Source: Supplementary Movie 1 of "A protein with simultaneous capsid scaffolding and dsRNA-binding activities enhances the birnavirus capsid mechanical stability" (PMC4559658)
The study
The authors use atomic force microscopy (AFM) to probe particles of infectious bursal disease virus (IBDV), a non-enveloped icosahedral virus with a single-layered capsid about 70 nm across. Purified populations, E1 to E6, differ in how many genome segments (dsRNA bound to the protein VP3, called RNP) they contain, from none to four.

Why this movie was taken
It belongs to the mechanical fatigue tests. A single particle from population E2 (one RNP), adsorbed on graphite in buffer, is imaged over and over in jumping mode at a maximum force of about 150 pN, below the breaking force. Each scan is thus both an image and a round of loading. There were 16 scans in about 64 min, roughly 4 min each; the file has more frames than scans, so intermediate frames may be interpolated. There is no fluorescent marker: the picture is surface topography in one panel, and colour probably follows height (pale high, dark red to grey low), though no key is given. No clock or scale bar is seen in the frames supplied.

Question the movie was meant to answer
How do the shape and height of a one-RNP particle respond to repeated low-force loading, if at all?

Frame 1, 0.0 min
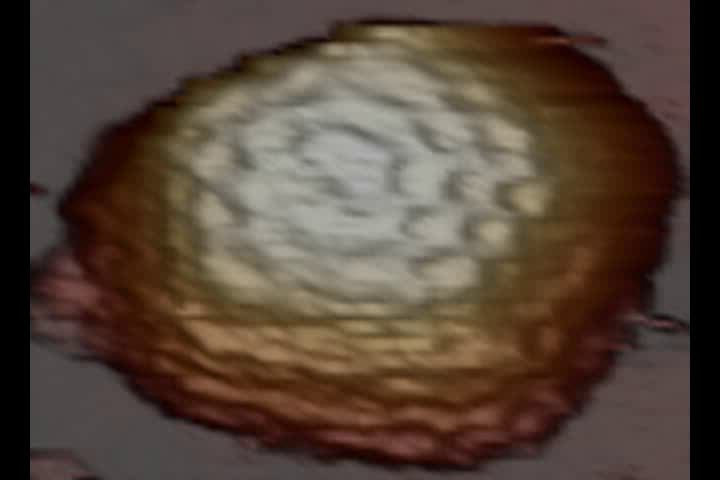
The object is one birnavirus particle, which at the start of the test is standing as an intact, closed shell. From structural work, the IBDV capsid is a single T=13 layer of 260 VP2 trimers, whose outward projections contact host cells. Inside, VP3 coats the dsRNA segments as RNPs, associated with the polymerase VP1, with no inner core shell to support the outer wall. The shell must survive outside the host yet still let the genome function after entry. This E2 particle carries only one of up to four RNPs, so its interior is probably loosely filled and its wall may get little internal support.

Each scan presses the shell repeatedly at about 150 pN, asking whether subthreshold loads gradually loosen contacts between trimers until the capsid sags, loses subunits or collapses.

For now the particle rises as a continuous dome with a high crown covered in distinct knobs, probably VP2 trimers or small groups of them, and no hole or missing patch is evident. The broad, smoother skirt partly reflects the tip's width, so it cannot be read as capsid spreading. Low material beside the base could be loose protein or a contaminant. With no height key, any initial flattening from adsorption to graphite cannot be judged.

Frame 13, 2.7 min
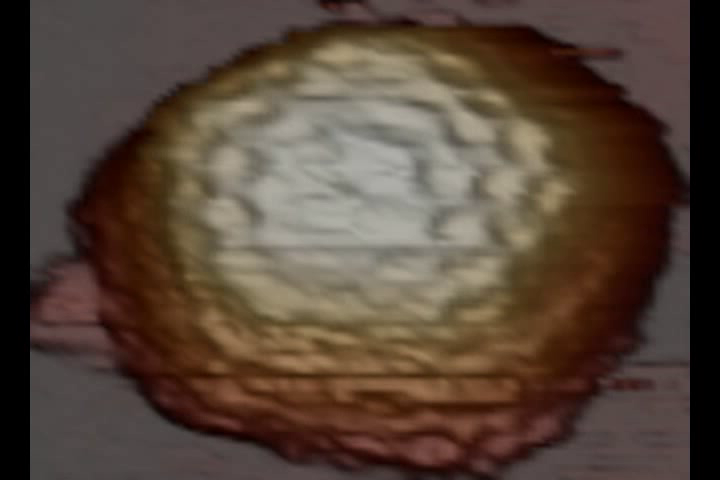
The capsid carries its first repeated loading without visible failure. Between these two successive scans it keeps a closed, high dome, and no pit, crack or lost patch opens in the crown. At about 150 pN the wall probably dents slightly under the tip and springs back, because the contacts between neighbouring VP2 trimers stretch without coming apart. Even with one RNP inside, the shell itself seems able to take this load for now.

The knobs around the crown's shoulder remain but look different in outline, and the summit reads a little smoother. Its palest patch has dulled slightly while the bare graphite keeps its tone, so the roof may have settled by a small amount. Trimers could also have shifted or been pressed slightly inward, but a small change in tip contact or drift would look the same, so this is not evidence of fatigue. The straight step across the crown follows a scan line and is not a fracture. The low material beside the base stays in place, so it gives no sign that the capsid is shedding subunits.

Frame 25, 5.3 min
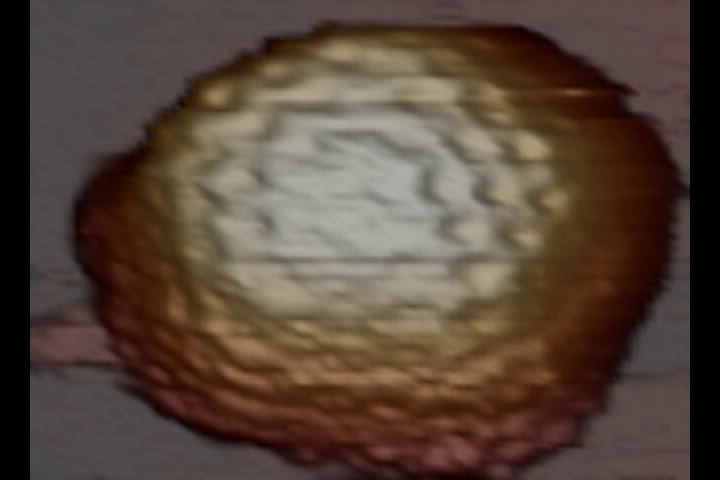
The capsid comes through another round of loading still closed and domed, so the contacts between VP2 trimers hold without visible loss of wall. The new surface appears in one step and then stays the same, so this is a single further scan, not a gradual deformation. The knobs on one shoulder of the crown keep their arrangement from the previous scan, which supports reading them as real capsid relief, probably trimers or clusters of trimers that spring back after each indentation.

On the opposite shoulder, two rounded knobs now look flatter and more angular, and the flank below them bulges slightly. Local yielding of the poorly supported wall is possible, but a changed tip contact or drift could do the same, and no gap has opened. The low material beside the base has shrunk from a rounded lump to a thin streak; it was probably loosely attached and pushed by the tip, and need not be capsid protein.

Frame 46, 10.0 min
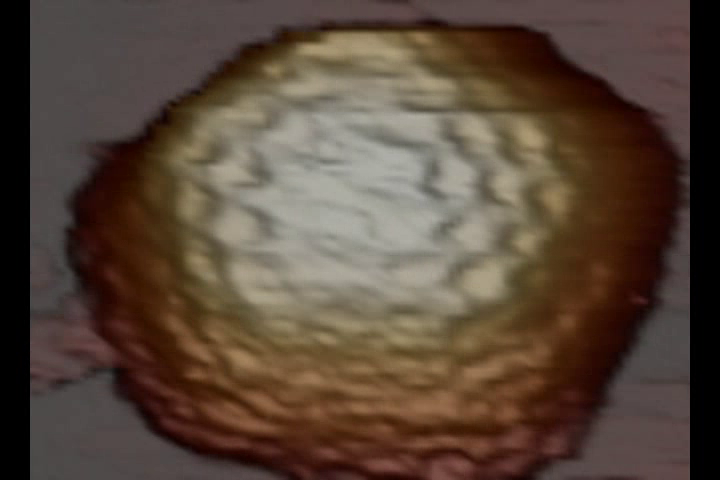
The capsid takes two more rounds of loading and still behaves elastically: its dome stays closed and high, and no VP2 patch drops out. The two shoulder knobs that had looked flattened are rounded again in both new scans, and the knobs on the opposite shoulder keep their places. The earlier hint of local yielding therefore now looks more like a passing change in tip contact, although a reversible dent that recovered between scans is possible.

The lower crown, cut by straight steps in the preceding scans, now appears continuous with the summit. A real crack between trimers would be unlikely to vanish like this, so the steps were probably brief tip-contact shifts; a similar one now crosses the upper crown.

The pale summit looks slightly broader, so there is no clear flattening. Its very palest tone, however, is a little duller than at the start while the graphite is unchanged, which leaves room for slight settling of the roof. So far, no contact between trimers has visibly failed, even with only one RNP inside.

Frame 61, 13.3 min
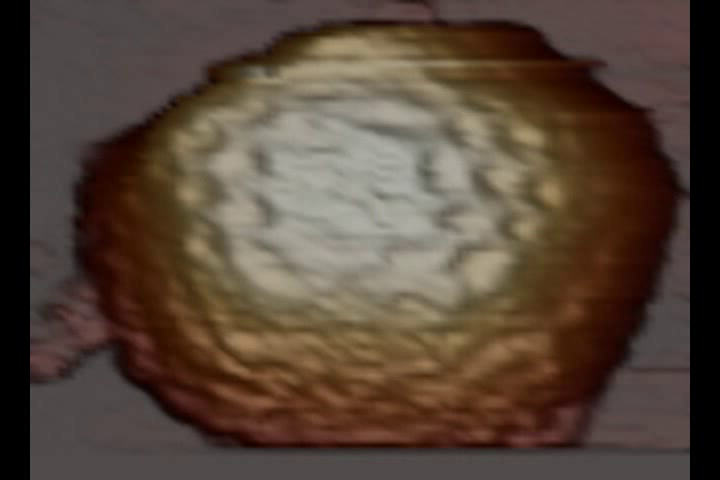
The capsid absorbs one more round of loading, and its contacts between VP2 trimers still hold: the new scan shows a closed, high dome with no pit or missing patch. The two rounded knobs on one shoulder and the chain of knobs opposite keep their relative places, so the surface lattice has not visibly rearranged. This is what elastic indentation would leave behind, with each trimer returning to its position once the tip lifts.

The flank below the crown has changed most. Its small bumps now read as longer ridges with a deeper furrow, and a neighbouring shoulder knob looks stretched. Trimers there could have tilted slightly, but the tip meets this steep wall with its side, so altered contact is at least as likely.

The earlier upper-crown step has gone and another lies nearer the edge, supporting a tip artefact rather than a crack. The straight-cut base is probably the image boundary after drift, not lost wall.

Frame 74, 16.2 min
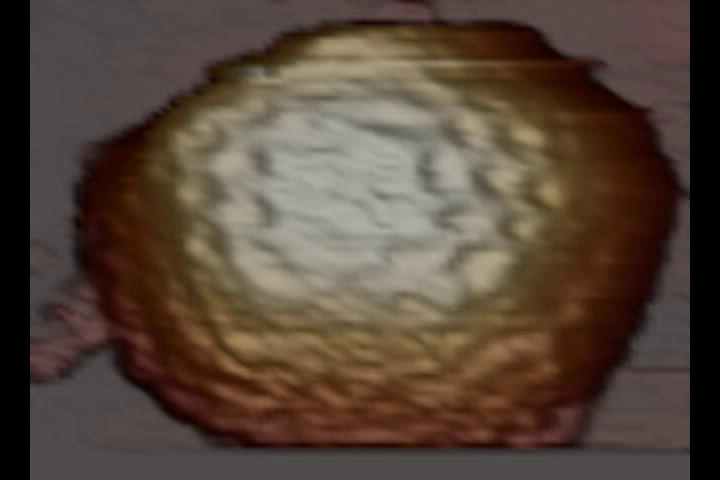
The capsid shows no new response here, because the same scan is still on display. Every knob, the furrowed flank, the step near the edge and even the fine scan-line noise match the previous frame, whereas a fresh pass of the tip would have changed at least the noise. The interval therefore adds no visible round of loading, and its stillness cannot count as further evidence that the contacts between VP2 trimers resist fatigue.

The particle's last recorded state still stands: a closed dome with no missing patch. Whether the ridged flank reflects trimers that have tilted slightly or only a change in tip contact remains open. If the next scan shows the same ridges, a lasting change in the wall becomes more plausible; if the small bumps return, elastic recovery or a tip effect would be the better explanation.

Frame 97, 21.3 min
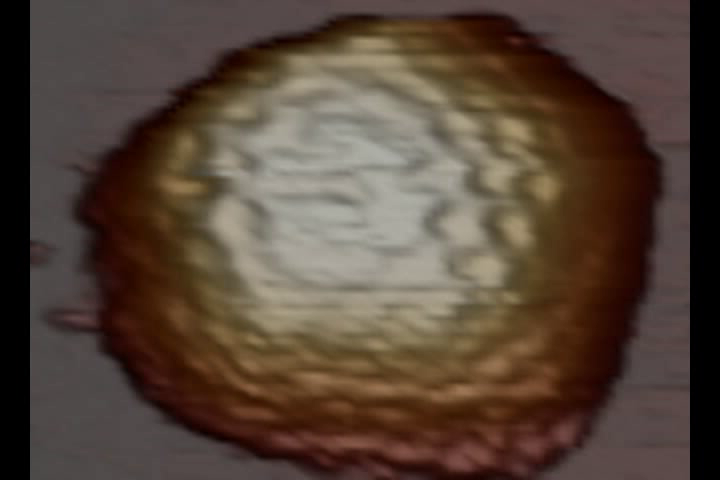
The capsid takes two more rounds of loading, and its VP2 shell still holds as a closed, high dome with no lost patch. The chain of knobs along one shoulder survives both scans in the same order and looks crisper in the second, so the trimers or trimer clusters there seem to return to their places after each push.

The opposite shoulder is less steady. A knob on its outer side dulls in the first new scan and drops further in tone in the second, when a small recess opens in the crown's edge between the two rounded knobs. The upper of these knobs is now faint, and the lower has run into the crown edge below it as a longer ridge. Trimers may have been pressed slightly inward, where the single RNP probably gives little support, but these knobs flattened and recovered before, so this cannot yet establish fatigue.

The flank's slanted ridges have largely given way to bands running mostly along the scan lines. This weakens the idea of lasting trimer tilt and favours changing tip contact. The base is now rounded again, confirming that its straight cut was not lost wall.

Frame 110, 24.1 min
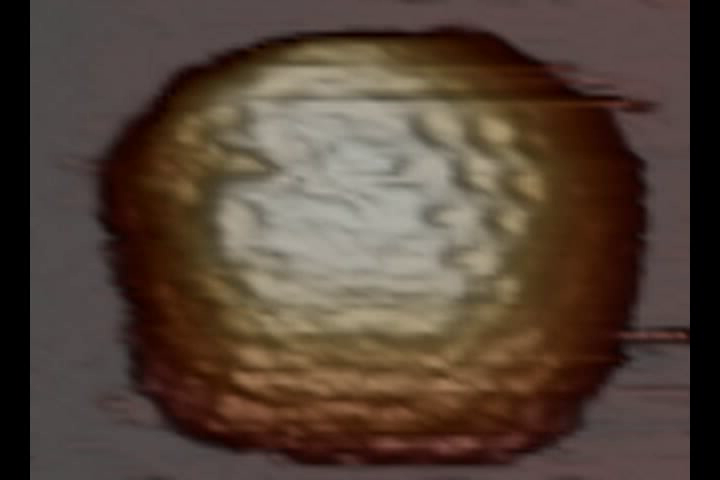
The capsid meets one more round of loading with its shell still closed and high, but one shoulder now shows the most distinct local change so far. A wedge of lower surface cuts into the crown just above the lengthened knob, where the edge was already recessed and the upper knob had faded; that knob is no longer seen. On the opposite shoulder, crossed by the same scan lines, the chain of knobs stays well resolved and in order, so a tip shift affecting whole lines does not easily explain the notch. A few VP2 trimers may have been pushed inward where the wall probably lacks RNP support; losing a trimer is possible but unproven. It is a shallow indentation, not a visible hole, and if it disappears in the next scan, a reversible dent or local tip effect would be likelier.

The streaks running from the upper crown onto the graphite follow the scan lines, so they probably reflect unstable tip contact or dragged loose material rather than wall peeling away. The particle's mid-height width has shrunk by about 5% since the last scan, on both sides, while the summit hardly dulls. A sharper tip contact could do this, so the squarer, narrower outline is weak evidence of deformation.

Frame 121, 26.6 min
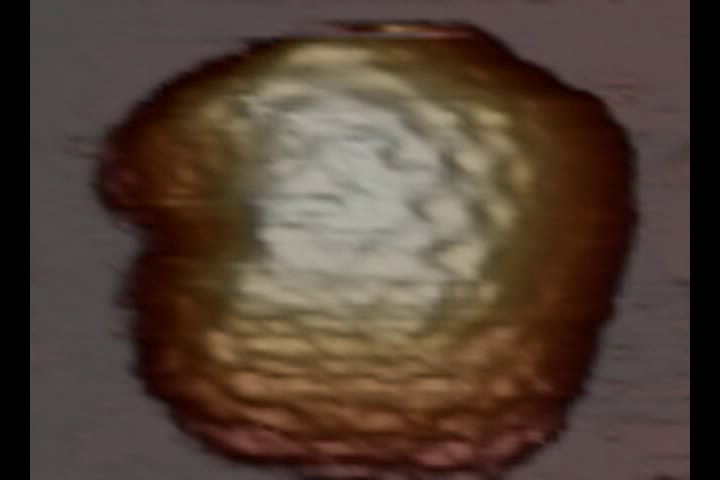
The capsid now shows its first convincing local failure: the weakened shoulder has given way instead of springing back. The notch of the previous scan has spread down the crown and taken in the lengthened knob below it, so the high surface ends well short of its former edge. The particle's outline is cut in beside it, as expected if the tip can now reach further in where the wall used to hold it off.

On the same scan lines, the opposite chain of knobs keeps its order, which argues against drift or a tip change. The contacts between VP2 trimers have probably loosened over repeated loads until a patch buckled inward or came off. No detached fragment is visible, so the two cannot be separated.

The damage stays local: the summit is still high and the lower flank shows rows of bumps, probably intact trimer relief. The recess at 21.3 min may thus have been early yielding.

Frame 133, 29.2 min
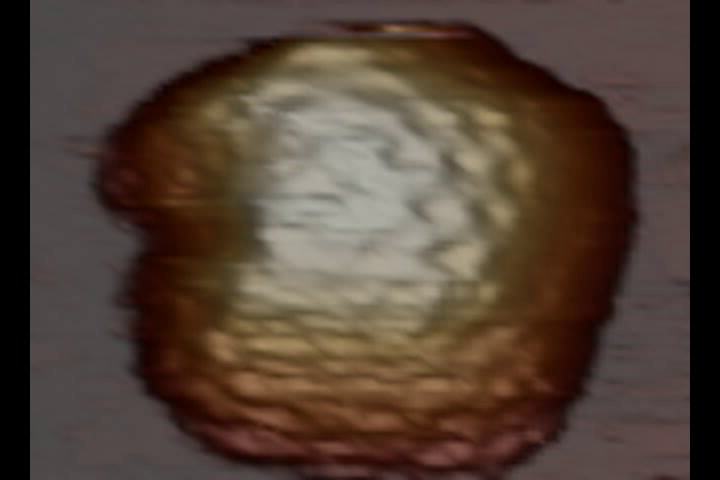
The capsid shows no new response over this interval, because the same scan stays on display: the collapsed shoulder, the opposite chain of knobs, the rows of bumps on the lower flank and even the streaks on the graphite all match the previous frame. No visible round of loading has been added, so the damage's apparent stability does not show that the wall has settled, and the intact summit is not fresh evidence of resistance.

The failure therefore still rests on two successive scans, the notch and then its spread. The next scan should help. If VP2 trimers have come off or the patch has buckled for good, the gap should remain or widen as trimers at its edge, now missing neighbours on one side, probably loosen more easily. If the shoulder returns, a reversible dent or a local tip effect would be likelier, and calling this a convincing failure would have been too strong.

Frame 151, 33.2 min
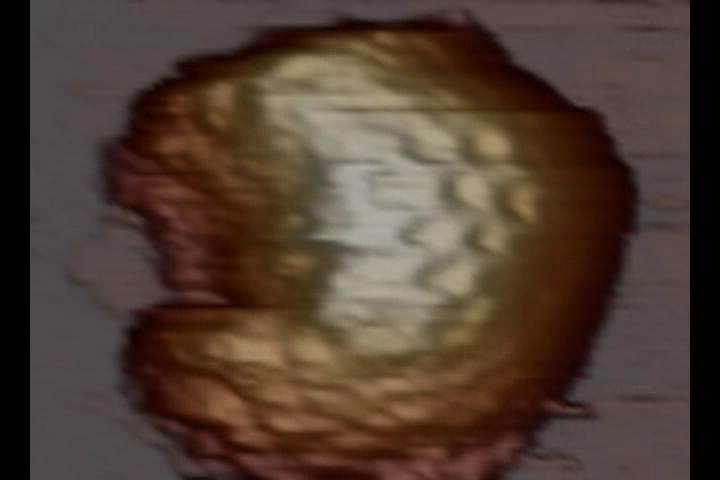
The capsid is failing progressively: over two more rounds of loading, the damaged shoulder does not recover but grows. In the first new scan the gap persists and bites further into the lower crown. In the second, the side wall beside it has dropped close to the graphite, and the high crown has narrowed to a strip. This makes a reversible dent unlikely and supports the failure called at 26.6 min. VP2 trimers at the edge have neighbours on one side only, so each push probably loosens them more easily and the breach spreads from its rim.

The gap's lower border is straight along a scan line, so a piece of wall may have given way partway through the scan; if so, the lobe below could be missing next time. A faint low patch on the graphite beside the gap, visible in both scans, may be shed VP2 or leaked RNP, but nothing here identifies it.

The opposite knobs remain sharply ordered, so the intact lattice there still bears load.

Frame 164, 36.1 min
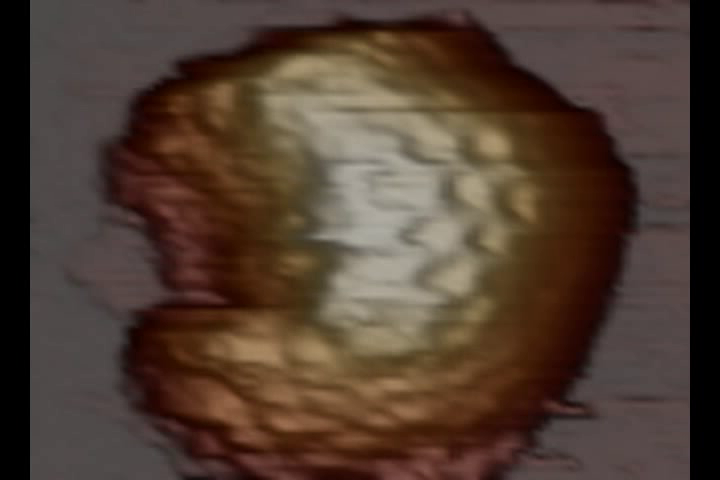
The capsid shows no new response here, because the same scan stays on display: the gap, the lobe below it, the opposite knobs and the fine scan-line streaks all match the previous frame. No visible round of loading has been added, so the breach has not been shown to stop growing, nor the remaining VP2 lattice to resist further.

The last recorded state is a partly collapsed shell, with one side wall down near the graphite and a narrowed crown still standing on the rest. My suggestion that wall gave way partway through this scan needs a condition: it works only if the tip scanned from the lobe toward the gap, recording the lobe before the loss. If it travelled the other way, the straight border would more likely mark a jump in tip contact or displaced wall material. Loss of the lobe in the next scan would favour collapse; its persistence would suggest that this part of the wall still holds.

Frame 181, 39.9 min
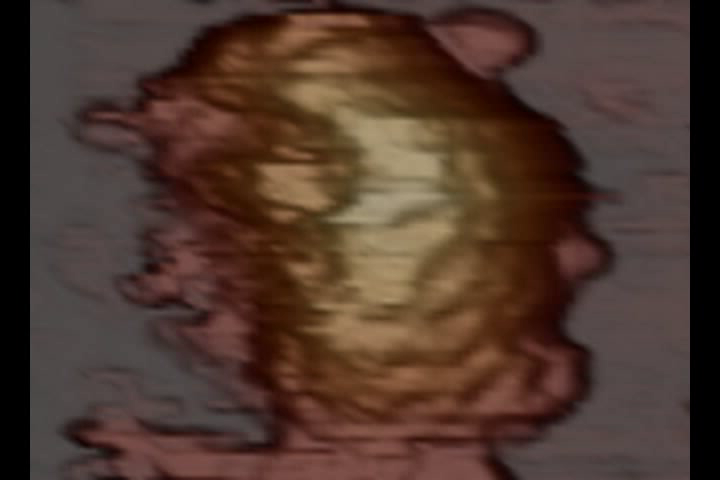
The capsid moves from failure on one side to collapse of its whole crown, as two more rounds of loading break down wall that had held until now. In the first new scan, the lobe below the gap is gone, which favours real loss of wall there; the lower half of the crown drops behind a sharp step, and the summit dulls more in this one scan than in all earlier scans together. In the second, the chain of knobs on the opposite shoulder loses its order and the palest summit shrinks to a small patch. The graphite keeps its tone, so if tone follows height on a fixed scale, the particle is now losing height quickly. Each lost VP2 contact probably shifts load onto remaining neighbours, so even the sound lattice yields. A raised central ridge still stands.

Low, irregular material now spreads from the base, first mostly beside the breach and then on the opposite side too. It is probably shed VP2, perhaps with released RNP, though topography cannot tell them apart. A raised lump within the breach could be displaced wall or exposed RNP. A blunted or contaminated tip might blur the knobs, but would not explain the lost lobe and spreading debris together.

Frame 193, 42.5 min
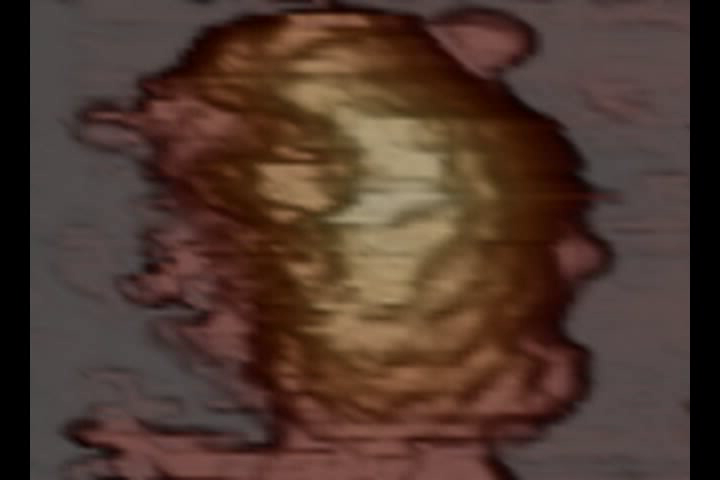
The capsid shows no new response here, because the same scan stays on display: the small pale summit, the lump within the breach, the debris on both sides of the base and even the scan-line streaks all match the previous frame. No visible round of loading has been added, so the stillness does not show that the collapse has paused or that the remaining VP2 contacts have settled.

The last recorded state is an opened, lowered particle that still keeps a raised central ridge. The next scan can separate two outcomes. If the ridge shrinks while low material spreads, the remaining wall is probably still losing trimers under load. If the ridge persists, wall fragments held together by surviving VP2 contacts, or the single RNP beneath, may be propping it up, though topography alone could not tell which.

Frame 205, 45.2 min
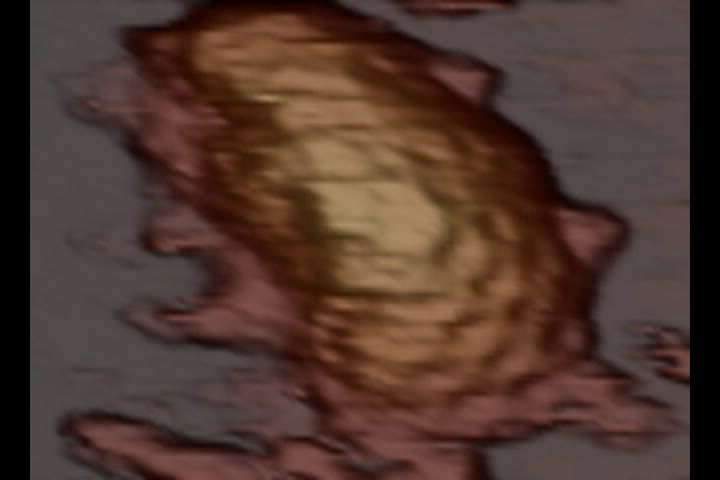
The capsid loses more height and wall in one further round of loading, so the collapse is still advancing. The palest summit is gone and what remains is a lower, slanted ridge; if tone follows height on a fixed scale, this is the first of the two outcomes proposed at 42.5 min. VP2 trimers bordering the breach have probably lost too many neighbours to hold the ridge up, so it settles as they detach or buckle.

The raised lump in the breach is no longer distinct, and that side is now a bare slope down to low material. The lump may have been pressed flat or swept away, whether it was wall or RNP. Low material reaches farther from the base on the opposite side, and a separate scrap appears on the graphite there, consistent with shed protein.

Drift alone is unlikely to explain the slant, because the debris strand beyond the base stays nearly in place. Small bumps persist on the opposite flank, so some lattice may survive.

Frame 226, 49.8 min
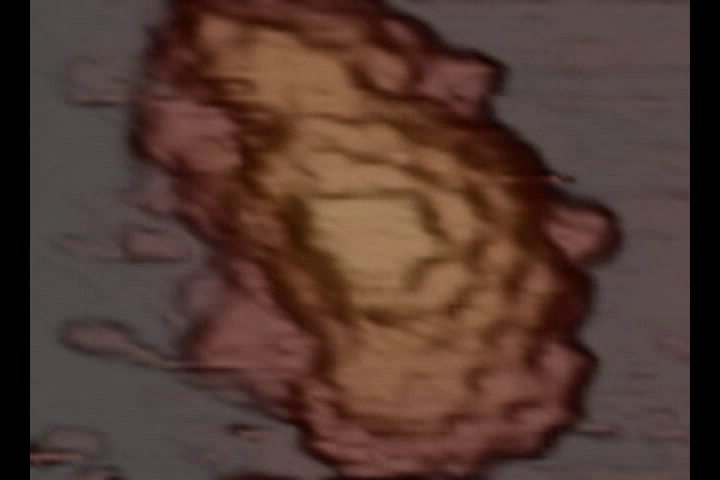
The capsid goes through two more rounds of loading, and what remains settles into a lower mound that changes less from scan to scan. The top loses some more of its pale tone each time, consistent with slow height loss. A flat-topped plateau nevertheless keeps nearly the same outline in both scans, even as the particle drifts within the field. Its straight upper edge travels with it, so it is more likely a real step in the wreckage than the passing tip jumps seen earlier. Collapsed VP2 wall, perhaps resting on the RNP, may be more tightly packed here, with less hollow left to give way.

The margins also stay much as they were between these two scans. The near end carries a low, knobby rim in both, and the far end was partly outside the first scan, so its shape cannot be compared. Bumps persist along the flank opposite the breach, where some trimers may still be linked.

The loose material is less stable. The debris near the base breaks into pieces in the first scan, so the tip probably sweeps it about. In the second, a blob on a thin strand shows beside the breach; it could be protein or RNP.

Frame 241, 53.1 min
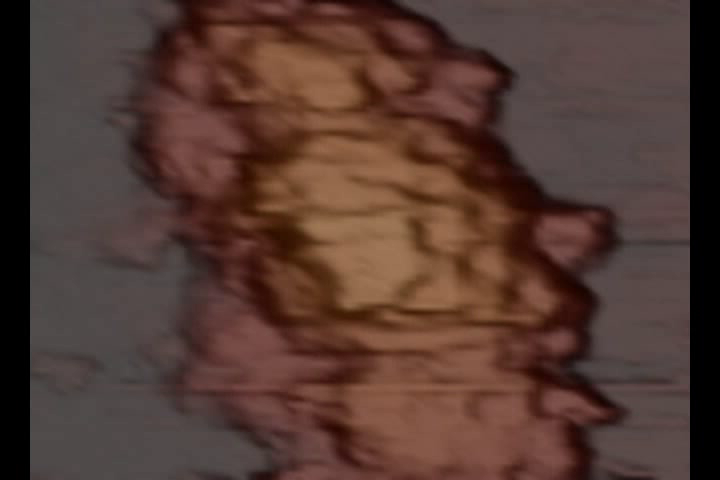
The capsid wreck takes one more round of loading and its core is now yielding too, breaking the mound into separate parts. The plateau loses more of its pale tone and its straight upper edge nearly fades; its notched side edge persists, so part of that packed VP2, perhaps lying over the RNP, still holds.

A low furrow now sets the far lobe apart from the core. On the other side, a sharp step separates the core from a lower near end, whose mound and knobby rim have spread into a flatter apron. Trimers there probably slid apart or detached once too few contacts joined them to the core. However, the step follows the scan lines, so a tip jump or drift may exaggerate both the drop and the apparent lengthening.

The blob and strand beside the breach are reduced to a faint smear, while a nearby lump on the opposite flank stays attached. The loose material, VP2 or RNP, was probably swept away.

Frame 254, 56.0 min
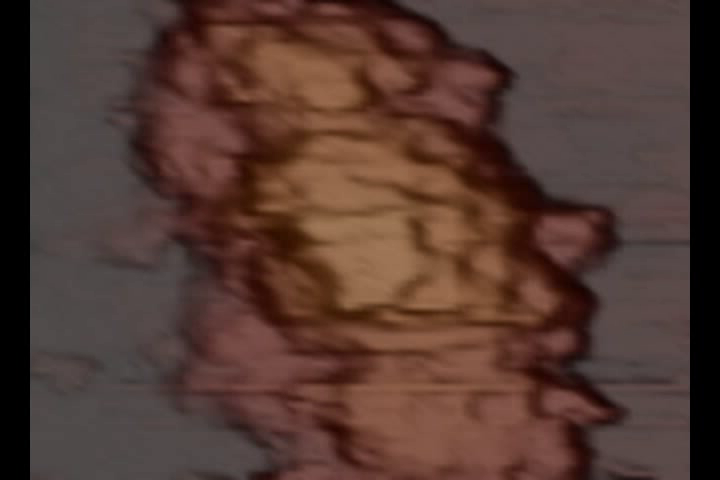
The collapsed capsid shows no new response here, because the same scan stays on display: the core, the furrow setting off the far lobe, the lump on the opposite flank, the flatter near end and even the scan-line streaks all match the previous frame. No visible round of loading has been added, so the stillness does not show that the remaining VP2, or any RNP beneath it, has become stable.

The last recorded state is a low, elongated wreck in several parts, and it is still uncertain how far the near end has really slumped, since the step bordering it follows the scan lines. If the next scan keeps that apron low but loses the straight step, trimers there have probably spread over the graphite. If the apron shortens or rises again, drift or a tip jump probably exaggerated the change. Further lowering of the core would suggest that its packed protein is still yielding.

